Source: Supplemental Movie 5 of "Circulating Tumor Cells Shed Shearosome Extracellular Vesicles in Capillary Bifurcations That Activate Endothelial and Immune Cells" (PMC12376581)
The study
The authors push single tumour cells or multicellular clusters through microfluidic channels that copy the size and branching of human capillaries, under physiological pressures, and film how they behave at the branch point.

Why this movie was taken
It is the cluster example, alongside movies of single cells. A multicellular cluster of MDA-MB-231 human breast cancer cells is in bifurcation variant UNA_5/9 (unequal, narrow, asymmetric), where a parent channel splits into two daughter channels of different size. Constricted devices are 7 µm high. No drug treatment is mentioned. Green is cytoplasm (CMFDA cell tracker in the movie caption; the methods give Calcein-AM for clusters); blue is nuclei (Hoechst-33342). It is a single panel of live fluorescence; the channel walls are not stained. Constricted devices were driven by 10 to 30 cm of water pressure; the value for this movie, the frame interval and the scale are not given.

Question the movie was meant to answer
How does a cluster of tumour cells behave at a capillary-sized branch point, and what happens to its cytoplasm and nuclei there?

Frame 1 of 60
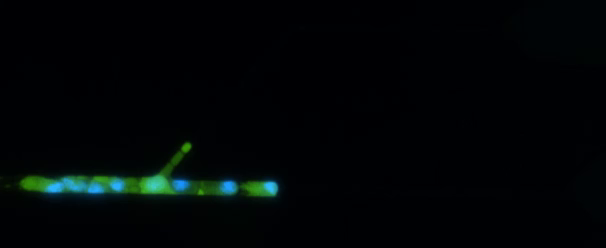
The system is a cluster of MDA-MB-231 breast cancer cells being pushed by fluid pressure through a capillary-sized fork. Each cell is a soft, tracker-filled cytoplasm around a stiffer Hoechst-stained nucleus, and cell-cell contacts hold the group together. In other confinement studies, cytoplasm flows into gaps that the nucleus resists entering, and clusters can unfold into chains to pass capillaries. A fork adds a conflict: pressure can draw one cell, or neighbouring cells, into both daughters, so the experiment tests whether the cluster picks a branch, splits, or tears.

Here the cluster is already across the fork and stretched into a train filling the channel. Roughly four or five nuclei crowd the parent channel, one cell sits at the junction, and about three nuclei lie in the wider, straight daughter, where the leading cell looks nearly separated by a dark gap. The narrow daughter holds only cytoplasm, without visible Hoechst, and thin dark breaks divide it into pieces. The junction cell is probably feeding this strand while its broad, diffuse nucleus stays at the mouth. The pieces may be pinched-off fragments, or lobes still joined by threads too thin to see; one frame cannot tell, nor show whether the train is moving.

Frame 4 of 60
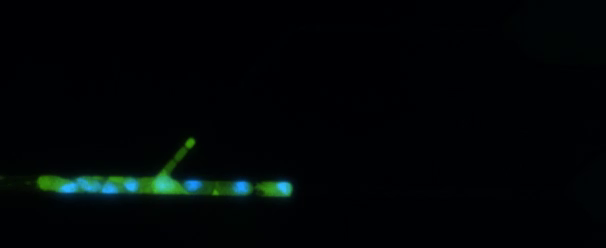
The cluster is moving, and both branches are taking material from it, though unequally. The train of nuclei advances nearly as a unit into the straight daughter, while the cytoplasmic strand in the narrow daughter lengthens at less than half that speed. Its existing pieces move outward together and its base elongates, which supports the idea that cytoplasm is being fed in from the junction; no Hoechst signal follows.

The junction cell is where the two pulls meet. Its nucleus moves only about half as far as those ahead and behind, so the following cells close up on it while its cytoplasm stretches downstream as a wedge. Probably its body is anchored by the arm in the narrow branch and pushed by the cells behind.

The leading cell is loosening from its neighbour. The faint tracker signal linking its pointed tail to that cell weakens and the gap widens by roughly a third, while the two nuclei keep nearly the same spacing, so the tail is probably thinning or being drawn in. Whether the strand's pieces are connected remains unresolved.

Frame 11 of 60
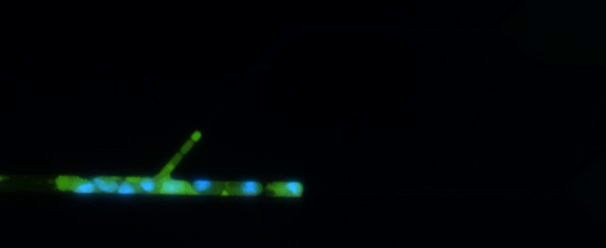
The cluster keeps moving into both branches and slows as it compacts at the fork. The cells in the parent channel advance almost twice as far as those in the straight daughter, and their pace falls over the interval. Part of this difference is expected where flow splits in two; the rest is probably cells packing together, since the nucleus behind the junction closes on the junction nucleus.

The cytoplasmic strand now extends about as far as the train ahead, so it no longer lags as it did earlier. A new brighter segment appears at its base behind the older pieces, supporting continued feeding from the junction, still without visible Hoechst.

The junction nucleus slides past the narrow mouth and keeps pace with the nuclei ahead, which weakens my idea that the strand anchors it. The following cell now nears the mouth and may start contributing cytoplasm, though cell borders are unresolved. The leading cell separates further: its gap widens by nearly half, its tail draws in and its nucleus edges away from the one behind.

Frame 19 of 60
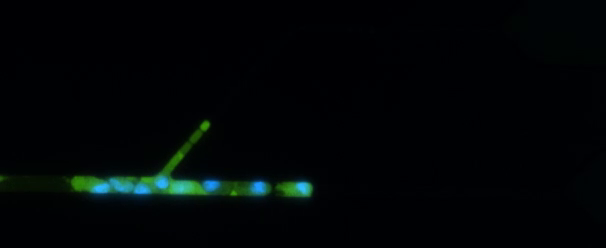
The cluster now brings a second nucleus to the point of choice. The cell behind the old junction cell has its nucleus at the mouth of the narrow daughter, where it looks rounder and shifts toward that branch late in the interval. Cytoplasm drawn into the branch is probably pulling it sideways, but the strand still shows no Hoechst, so entry has not begun.

The strand now advances about 1.4 times as far as the train in the straight daughter. Its old pieces move outward together while the segment at its base lengthens, so the branch is being fed faster relative to the train, perhaps by this new cell too.

The three nuclei behind keep their spacing as they advance, which argues against my earlier idea of packing within the parent channel; cytoplasm diverted into the strand better explains why cells upstream still outpace those downstream. The leading cell's gap still widens, but more slowly, and the tracker signal in it falls close to that of the fluid upstream.

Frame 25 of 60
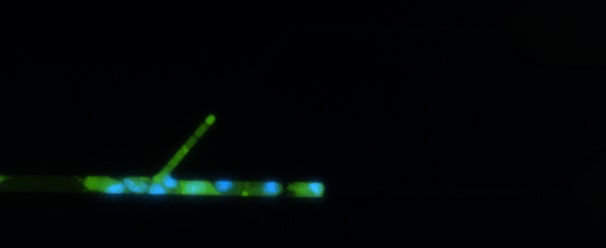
The cluster's second nucleus is being turned away from the narrow daughter. It first edges up into the mouth, then slides to the downstream corner, no Hoechst signal having entered the strand, and the next nucleus moves alongside it from below. My earlier idea that the sideways pull might lead to entry now looks weaker: the nucleus is probably too large and stiff for that opening at this pressure, while the wider daughter offers an easier path.

At the corner this nucleus advances only about half as far as those behind, so the cells bunch there: local packing at the fork, even though the upstream nuclei keep their spacing. The train starts slowly and speeds up late, perhaps because the wedged nuclei are rearranging and resistance drops.

The strand still lengthens from its base, but now advances only about two-thirds as far as the train, reversing its earlier lead. Flow resistance or limited cytoplasm supply could explain this. The leading cell keeps its gap.

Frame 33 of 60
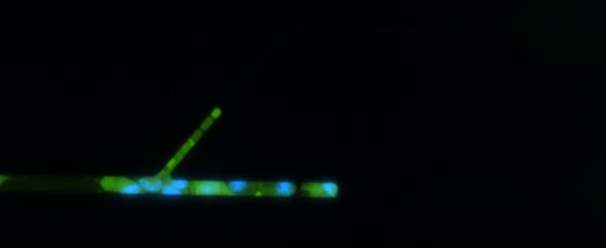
The second nucleus is now clearing the fork into the wider daughter, completing its rejection from the narrow one. For most of the interval it barely moves at the corner while the nucleus below it draws alongside. It then lengthens along the channel wall and slides downstream, just as the train and the strand both speed up. This timing supports the idea that nuclei wedged at the fork limit the whole cluster's flow, although a rise in driving pressure could also contribute.

The next nucleus reaches the narrow mouth, and cytoplasm beside it spreads into the strand's widened base, where a new bright segment appears. The supply is probably passing from cell to cell, each giving cytoplasm while its nucleus passes by. Unresolved borders keep this tentative.

The strand again advances about two-thirds as far as the train, without visible Hoechst. The leading cell's gap widens only slightly, even during the speed-up.

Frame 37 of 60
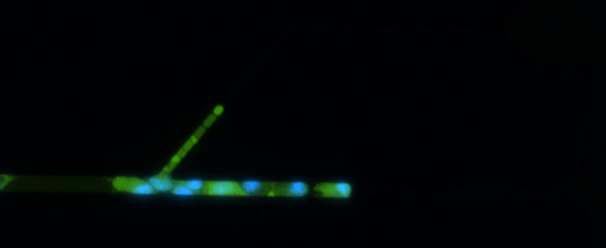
The cluster now sends most of its material down the wider daughter. The second nucleus and the one beside it have cleared the fork, sliding away still overlapping but with the second drawing ahead, so the wedge is loosening into a staggered file. The train keeps advancing and quickens at the end.

The next nucleus has moved up into the narrow mouth, where it advances slightly less than the nuclei around it and sits broad against the strand's base. The strand creeps outward by only about a quarter of the train's distance, its weakest share so far. This nucleus is probably acting as a soft plug that limits cytoplasm feeding, although growing drag along the longer strand would do the same.

Cells upstream now travel almost as far as those downstream, unlike earlier. That fits my explanation that their earlier excess reflected cytoplasm diverted into the strand. The strand still shows no visible Hoechst, and the leading cell keeps its gap.

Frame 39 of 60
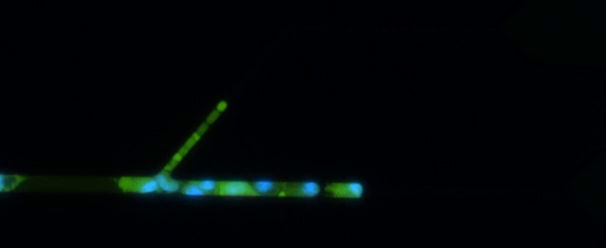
The third nucleus to reach the fork is now being bent around its downstream corner. It lies obliquely, one end still in the narrow mouth and the rest in the wider daughter, and advances only a little over half as far as the train, which pulls away late in the interval. A dark notch opens between it and the staggered pair ahead. Cytoplasm there is probably thinning under tension, or a cell-cell contact is parting; borders cannot distinguish these.

Cells upstream now advance only about half as far as the train, reversing their earlier excess. The cluster is therefore stretching at the fork, probably because this caught nucleus holds back the cells behind while flow carries those ahead.

The strand's tip advances nearly half as far as the train, but a bright segment nearer its base moves less than half as far as the tip, so the strand is lengthening partly by stretching or by its pieces drawing apart. The nuclear end covers the mouth more fully than before, so this advance does not come from a plug moving aside; still no visible Hoechst enters the strand. Another nucleated cell arrives far upstream, beyond a dim tracker-filled stretch. The leading cell keeps its gap.

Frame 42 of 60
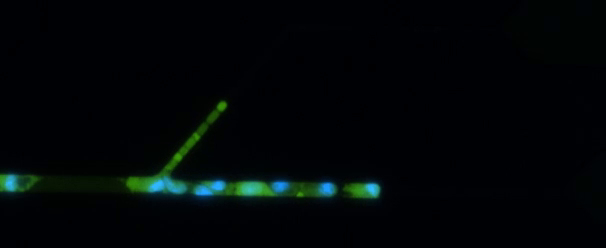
The cluster keeps stretching across the fork, while the strand in the narrow daughter stalls: its tip and bright segments stay in place as the train moves on. The third nucleus slides further into the wider daughter, but its bent end covers the mouth for most of the interval and only begins to draw out late, with the next nucleus pressed close behind. The stall therefore fits a nuclear plug. Yet an earlier nucleus at this mouth did not stop the strand, so drag along it, exhausted cytoplasm supply or tension from cells pulled downstream could also hold it.

The caught nucleus and the cells behind it advance about half as far as the leading train. The staggered pair also lags, and a dim gap opens between it and the diffuse nucleus ahead, so stretching now extends to that junction. Thinned cytoplasm or a loosening contact could explain it.

The cell arriving upstream moves nearly as far as the train and gains on the cluster's rear, so fluid is probably leaking past the held cells. The strand still lacks visible Hoechst, and the leading cell keeps its gap.

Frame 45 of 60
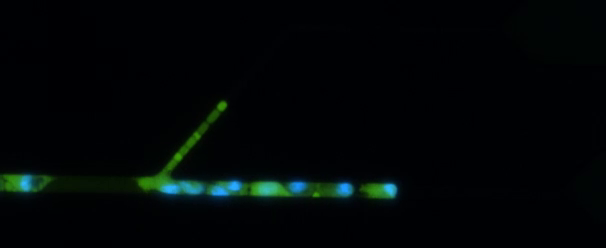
The cluster's last nucleus now leaves the narrow mouth and settles along the opposite wall of the wider daughter, so every nucleus of this cluster has taken the wider branch. Only tracker-filled cytoplasm remains at the fork, joining the trailing tail to the strand's base. The train gains speed as this nucleus clears, again supporting nuclei at the fork as a main source of resistance.

Nuclei from the third forward now travel almost equal distances, and the gap behind the diffuse nucleus stops widening. The stretching was probably elastic strain or cell rearrangement, not a break in progress.

The strand stays still and free of visible Hoechst while nuclei draw out of its mouth, and its pieces edge outward together only in the last frame, just after the mouth clears. This timing supports the plug explanation, although the step is small and a pressure change would look similar. The last nucleus and the cluster's rear edge both advance about three-quarters as far as the train, so the last cell lags as a whole, perhaps held by the strand or still squeezing past the corner.

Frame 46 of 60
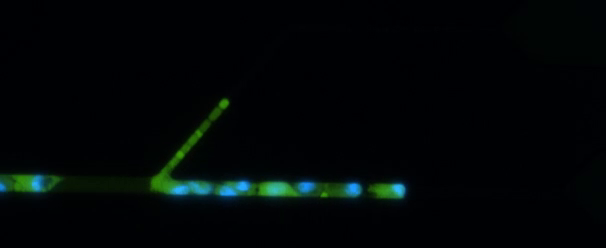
The cluster's tail now draws up into the fork, leaving one cytoplasmic mass straddling both daughters. Its rear edge moves about 1.5 times as far as the train and becomes blunt at the junction, reversing its earlier lag, so the strand is no longer visibly holding the tail back. Fluid pressure from behind, perhaps with elastic recoil of the stretched cytoplasm, probably gathers it there.

The strand picks up speed: its tip and bright segments shift outward together by about a third of the train's distance, still without visible Hoechst, as the last nuclear signal fades from its mouth. Its stall was therefore temporary, and the timing again fits an unplugged mouth. This outward shift shows that any pull from the departing cells is not winning, and it fits renewed feeding from the gathered tail, although a pressure change across the fork could also contribute.

The nuclei in the wider daughter travel nearly equal distances, so the train is no longer stretching, and the leading cell keeps its gap. The upstream group follows slightly faster than the train, with another nucleus entering behind it. The cytoplasm bridging the branches has not visibly torn.

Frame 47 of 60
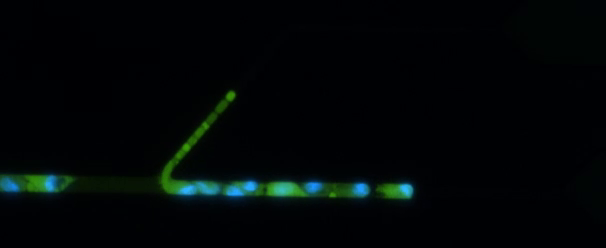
The cluster's last cell is now draped over the fork, its body in the wider daughter and its cytoplasm running into the narrow one. The blunt mass that filled the junction has thinned into a smooth curved bridge hugging the downstream corner, as its rear edge advances about 1.4 times as far as the train. Pressure from behind is probably pressing this tail against the dividing wall and drawing it into both branches.

The strand recovers strongly: its tip moves about 1.3 times as far as the train, and its segments move outward with it. The draining tail probably feeds it, which strengthens the renewed-feeding idea, although lower resistance at the cleared fork could also contribute. No Hoechst follows.

Nuclei in the wider daughter travel nearly together, and the leading cell keeps its gap. The upstream group moves over 1.5 times as far as the train, as expected if parent flow is now supplying both branches. The bridge is under probable tension but has not visibly torn.

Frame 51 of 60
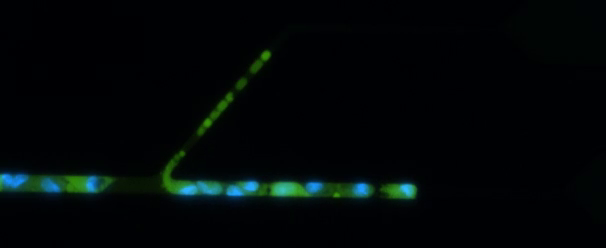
The strand in the narrow daughter is coming apart into a file of cytoplasmic pieces, while the cluster in the wider daughter almost stops. The outer pieces travel furthest and gaps widen between them, and a new gap opens between the strand and a short beaded stump on the bridge. Threads too thin to see could remain, but unequal spacing favours separated fragments. None carries visible Hoechst, so any shed pieces are probably anucleate.

The nuclei in the wider daughter move slightly at first and then hold still, and the bridge stays hooked around the corner. The upstream group keeps advancing, fast and slow in step with the strand's tip. Flow is therefore probably diverting into the narrow branch, with fluid slipping past the bridge and between the pieces, while the stalled cells plug the wider one. The hooked bridge may tether them, or wall friction may hold them.

The stump barely moves, so my renewed-feeding explanation does not account for this advance. A further nucleus enters behind the upstream group.

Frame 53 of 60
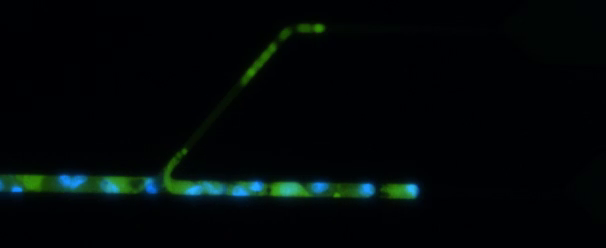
The cluster has now almost certainly shed its strand into the narrow daughter. The cytoplasmic pieces sweep outward as a convoy, rounding the next bend with their spacing nearly unchanged, while the beaded stump on the bridge hardly moves. The gap between them roughly quadruples and holds only an even tracker haze, about as bright as the fluid seen earlier in the parent channel and nearly absent ahead of the fragments. Dye-tinted parent fluid is therefore probably following the fragments past the hooked bridge. This strongly supports detached fragments, and without visible Hoechst they are probably anucleate.

The train first holds still, letting fragments and upstream cells accelerate. Early on the fragments travel almost twice as far as those cells, as expected if parent flow is funnelled into the narrower branch past the stalled cluster.

The upstream group, with more nuclei entering behind, reaches the hooked tail. Its lead nucleus appears ahead of its cytoplasm, probably because the two dyes were captured at slightly different moments during fast motion. The train's nuclei shift forward late, while its tracker signal barely moves, so the train may be restarting as this group pushes in.

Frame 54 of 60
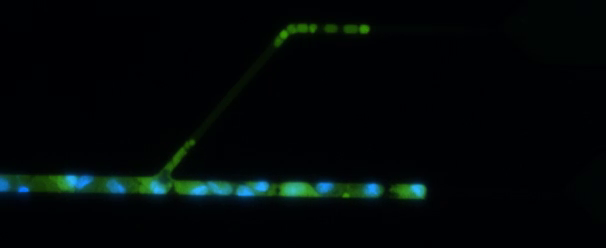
The cluster's last link across the fork has now probably been cut. The curved bridge around the dividing corner is gone: the train ends bluntly in the wider daughter, while the beaded stump straightens and slides into the narrow one. The incoming group's lead cell sits exactly between them, its nucleus below the narrow mouth, a thin dark line separating it from the train and dim cytoplasm reaching the stump's base. It probably pressed the stretched bridge against the corner until it thinned and snapped. A fine thread hidden there cannot be excluded.

The stump moves about a quarter as far as the older fragments, which keep racing ahead as their long trailing piece breaks up or rounds into beads. Both appear to lack Hoechst.

The train restarts abruptly, its tracker front advancing about as far as in each of the last steps before the stall. This fits release from the bridge or a push from behind. The incoming cells' tracker jumps forward until it surrounds the lead nucleus again, supporting the capture-delay explanation. The leading cell keeps its gap.

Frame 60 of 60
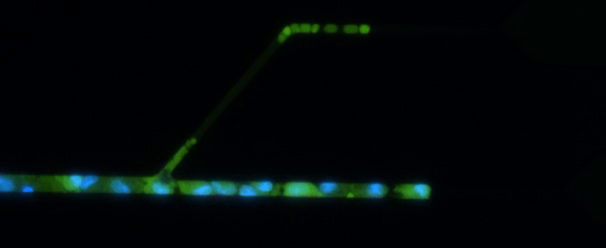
The whole system slows to a near standstill, with the cluster's split outcome intact. Cells in the wider daughter creep forward together, mostly early in the interval, and the upstream group moves almost as far. The fragments in the narrow daughter no longer race: the outermost pieces have stopped, while those at the bend close up behind them. The front pieces are probably held by wall friction as fluid leaks past.

The incoming lead nucleus sits below the narrow mouth and advances slightly less than the train, so this cell probably chokes inflow to both branches; a fall in driving pressure would look similar. Its cytoplasm still reaches the stump, which inches outward, perhaps beginning a new strand.

No bridge reappears across the corner, which supports a completed break. In this movie, visible nuclei take the wider branch, while cytoplasm is drawn into the narrower one and shed as fragments without visible Hoechst. The leading cell keeps its gap, and viability after this loss is not shown.

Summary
Fluid pressure drives the cluster through the fork while cell contacts keep most of it a train. Cytoplasm flows into the narrow daughter, but the stiffer nuclei probably resist entry: they are about 1.5 times as wide as that branch, which measures 0.56 of the wider one. At frame 1 the leading nuclei are already in the wider daughter and a segmented cytoplasmic strand is in the narrow one. Through frames 4–25 the strand lengthens from its base as successive cells pass, and the leading cell slowly draws away from its neighbour. Nuclei edge into the mouth, then turn away (frames 19–37), and the cluster slows and speeds up as they wedge and clear. Around frames 39–42 the train stretches and the strand stalls while a bent nucleus covers its mouth; it restarts at frame 45, just after the mouth clears. By then every nucleus of this cluster is in the wider daughter, and by frame 47 the tail bridges both branches. The strand separates around frames 49–51, and its pieces race ahead by frame 53. The bridge is gone at frame 54 as another group arrives. By frame 60 motion has nearly stopped. Real times are unknown because the frame interval is not given.

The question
The cluster passes the fork as a train, with its visible nuclei all taking the wider daughter while part of its cytoplasm enters the narrow one and is shed. Frames 1, 25 and 42 show this partition, frame 47 shows one tail spanning both branches, and frames 49–60 show separation. Other work with these cells in similar devices agrees: intact clusters favour the larger branch, and large shear-derived vesicles often form [PMC13197843]. The movie answers clearly for where nuclei and cytoplasm go, but only partly for mechanism and consequence. Cluster entry precedes frame 1, cell borders are unresolved, and faint DNA or thin threads could escape detection. Nuclear stiffness, pressure and flow are inferred. The plug idea is also incomplete, since an earlier nucleus at the mouth (frame 19) did not stop the strand. Neither survival of the cells nor generality beyond this cluster is shown.

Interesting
1. The strand is segmented from frame 1, gains bright segments at its base (frames 11, 33) and ends as rounded pieces (frame 60). One of the breaks already visible at frame 1 later opens into a wide gap, while the outermost two pieces stay paired. Several cells may each contribute fragments; moderately sure. Differently labelled cells in one cluster, with membrane and DNA dyes, would test this. Calcein retention and annexin V would report whether pieces are sealed or dying.

2. The bridge disappears as the next group reaches the fork (frames 53–54), so arriving cells may help sever a predecessor. They are probably not required: in the study's Supplemental Movie 2 a single cell sheds, and its hooked tail later parts at the corner, with no cell visible behind it. Comparing isolated clusters with closely spaced ones at fixed pressure, using fast membrane imaging, would test it.

3. The leading cell separates gradually and then stops separating. Its gap roughly triples from frame 1 to frame 42, as a faint tail linking it to its neighbour draws in and their nuclei move slightly apart; the nuclear spacing then holds through later stalls and accelerations. A thinning tether, or fluid trapped between the cells and moving with them, could explain this. The widening is clear, the cause is not. Imaging E-cadherin (often low in these cells), other adhesion proteins or membrane, adding tracer beads, and laser-cutting the gap would distinguish them.

